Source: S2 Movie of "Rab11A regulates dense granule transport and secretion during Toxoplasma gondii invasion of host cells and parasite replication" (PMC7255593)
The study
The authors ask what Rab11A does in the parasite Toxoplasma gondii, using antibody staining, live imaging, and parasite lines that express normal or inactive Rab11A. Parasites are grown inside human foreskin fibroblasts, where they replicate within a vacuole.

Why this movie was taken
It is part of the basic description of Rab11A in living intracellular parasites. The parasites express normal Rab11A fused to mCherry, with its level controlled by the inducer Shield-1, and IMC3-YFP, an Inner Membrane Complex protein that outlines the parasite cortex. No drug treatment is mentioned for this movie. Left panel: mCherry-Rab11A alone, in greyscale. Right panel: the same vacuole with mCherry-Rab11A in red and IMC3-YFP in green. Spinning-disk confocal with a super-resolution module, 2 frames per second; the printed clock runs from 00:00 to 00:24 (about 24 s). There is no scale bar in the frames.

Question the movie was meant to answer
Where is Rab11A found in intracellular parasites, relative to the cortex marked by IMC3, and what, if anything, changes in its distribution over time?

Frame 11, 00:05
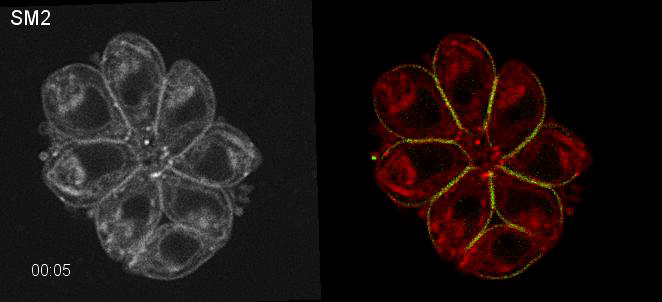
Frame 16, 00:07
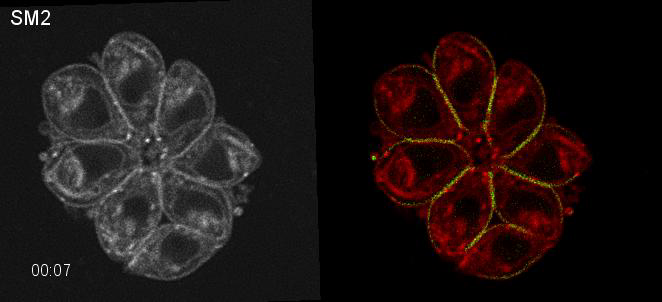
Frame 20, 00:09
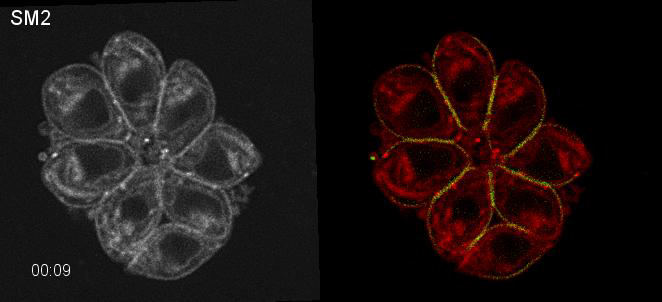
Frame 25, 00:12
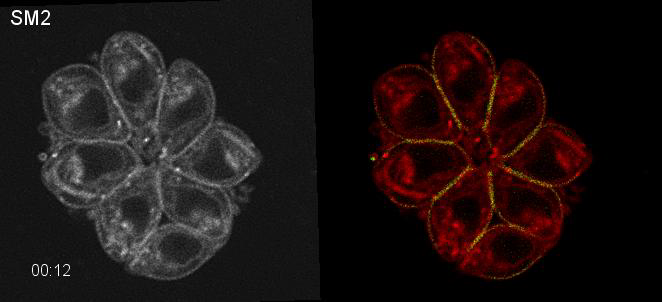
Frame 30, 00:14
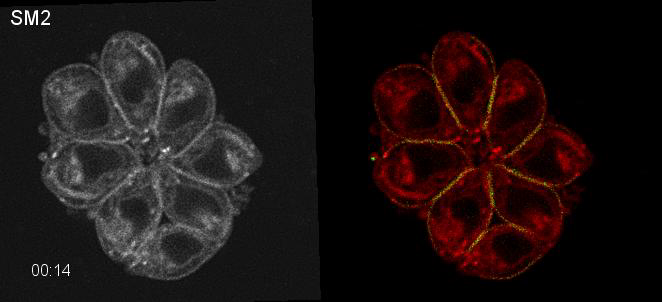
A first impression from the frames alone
The brightest basal Rab11A accumulation shifts around the rosette: lower boundary, then right-hand side, with the upper-left side joining late. Seen: the base of the lower boundary dominates at about 00:04-00:07 and then dims. The right-hand cluster becomes the dominant site from about 00:09. A bright accumulation forms at the upper-left/top base at about 00:19, followed by the upper-left pair at 00:21-00:22, while the right-hand site stays bright. Independent turnover at each pole could give this order by chance. A shared membrane pool passed between parasites through the residual body would give negatively correlated sites. No track crosses from one parasite to another, so a hand-off is only a hypothesis.

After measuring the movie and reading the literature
Rab11A clusters at rosette centre: no shown hand-off
Bright clusters of a trafficking protein where Toxoplasma parasites join at their back ends form and fade within seconds, but in the movies measured there is no reliable sign that material is passed in turn from one parasite to the next.

Said first: whether Rab11A passes between parasites cannot be tested in these movies; that needs photoconversion and volume imaging. What can be tested is whether the clusters rise and fall together or in turn.

Toxoplasma parasites dividing in one vacuole stay joined at their back ends through a residual body. Here that region holds changing clusters of mCherry-Rab11A, and the first reader saw the brightest move from the lower side to the right, then upper left.

The events are real in this one vacuole. The lower cluster grows about tenfold from frame 6 to 12, leads in frames 9-15, and is gone by frame 19 (brief return at 18). The right cluster leads from frame 17. The upper-left site peaks at frames 40 and 43-46 while the right stays bright. Drift is at most 0.1 pixel and mean brightness flat. A clean circuit is not there: an omitted spot at the top of the gap has the highest peak in frames 1-26, the right was bright by frame 7, and the upper-left had bursts at frames 16 and 19. Three sites have little IMC3 and may be residual body.

The sites are not reliably linked. Low-right r=-0.52 has p=0.21; changes between frames are unlinked in 6 of 6 pairs; no lagged positive link in 6 of 6 pairs. Unselected central sites give a variance ratio of 0.68, within the range of distant sites, and S1 gives 1.35 with 0 of 10 linked pairs. No track visits two sites, though fast vesicles could be missed.

Several results go the other way. The hand-picked sites vary less in sum than expected: ratio 0.49, p about 0.08, and p about 0.02 in 3 of 9 settings. The top and upper-left sites give r=-0.65, p=0.018. The lower site falls as the right rises in frames 15-17. In S4 two neighbouring poles give r=-0.53, p=0.009 in tight boxes, but -0.09 in wide boxes and -0.14 in the second half. These are uncorrected, and the S2 sites were chosen for peaking at different times. I therefore keep a shared pool as possible but unlikely.

The best reading is largely independent cluster turnover plus movement through the focal plane. Its cause is untested; clusters look confined under cytochalasin D, but these sites were not compared.

The paper already reports dynamic basal Rab11A, shows this residual body in Fig 1C, and proposes exchange; Fig 2 and S1 Fig add no time course. Exchange through this network is published for other cargo. Only the order of brightness in one vacuole is left as unreported.

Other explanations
Shared pool or local hand-off through the residual body, about 12%. For: position; fall of the lower site in frames 15-17 (1999 to 221) as the right rises (964 to 1762); faint spots between them in frames 9-11; the anticorrelations in S2 and tight-box S4; exchange is published. Against: no linked track, though at 2 fps fast vesicles can be missed and the tracker recovered only three long paths, so this is weak; right site already bright at frame 7; loss exceeds gain; S1 shows none; S4 effect vanishes when boxes take in nearby vesicles, as expected if vesicles merely leave the tight box (inference).
Focus or z movement of persistent bodies as the main cause, about 10%. Septa stay in place, but one plane cannot decide.
Delivery along each parasite's own cortex, a part-cause within the best reading. One cortical spot moves (188,173) to (176,169) in frames 20-26, then back to (182,172) by frame 31 without joining the right cluster, so even this one event does not show delivery.
Display scaling or bleaching as the whole cause, under 2%.

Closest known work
Nearest: PMC7255593 (source, opened): same movie, same basal and residual-body Rab11A, exchange hypothesis already stated; lacks only the time order. PMC6744512 (opened in passages): MIC2 vesicles cluster in the residual body on moving F-actin and are exchanged between parasites; most stationary in short recordings, mobile ones multidirectional; same kind of behaviour, other cargo, with tracks. PMC5375643 (opened in passages): FRAP shows actin-dependent exchange of cytosolic protein between parasites from about 20 s, and vesicles moving outside the parasites; no Rab11A dynamics in the passages read. PMC12503318 (opened in passages): parasites form a syncytium, surface SAG1 recovers across parasites in 5-10 min, endocytic vesicles collect in the residual body; Rab11A used only as a colocalisation marker in the passages read. PMC7880465 (opened in passages): MyoF loss puts rhoptries and micronemes in the residual body. PMC6372287, PMC5477499: abstract openings only. Left as new: the order of brightness in one vacuole, without reliable statistical support.

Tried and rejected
Zero-lag and difference correlations with surrogates; lagged correlations and ROI/threshold robustness; variance ratio against distant quadruples; S1 site sequence and pairs; S4 two-pole correlation: first run r=-0.52, p=0.00, then box and detrending scan, r -0.13 to -0.55, which also showed about 5 px apparent drift by one estimator and about 81-97 saturated pixels in the large pole, then masked drift correction, which left it only in tight boxes. Spot linking: a check had a bookkeeping bug and was discarded; a check is the corrected run. Global bleaching, drift and scaling rejected as the whole cause in S2. Five literature searches gave no paper, by title and opening, describing such a rotation.

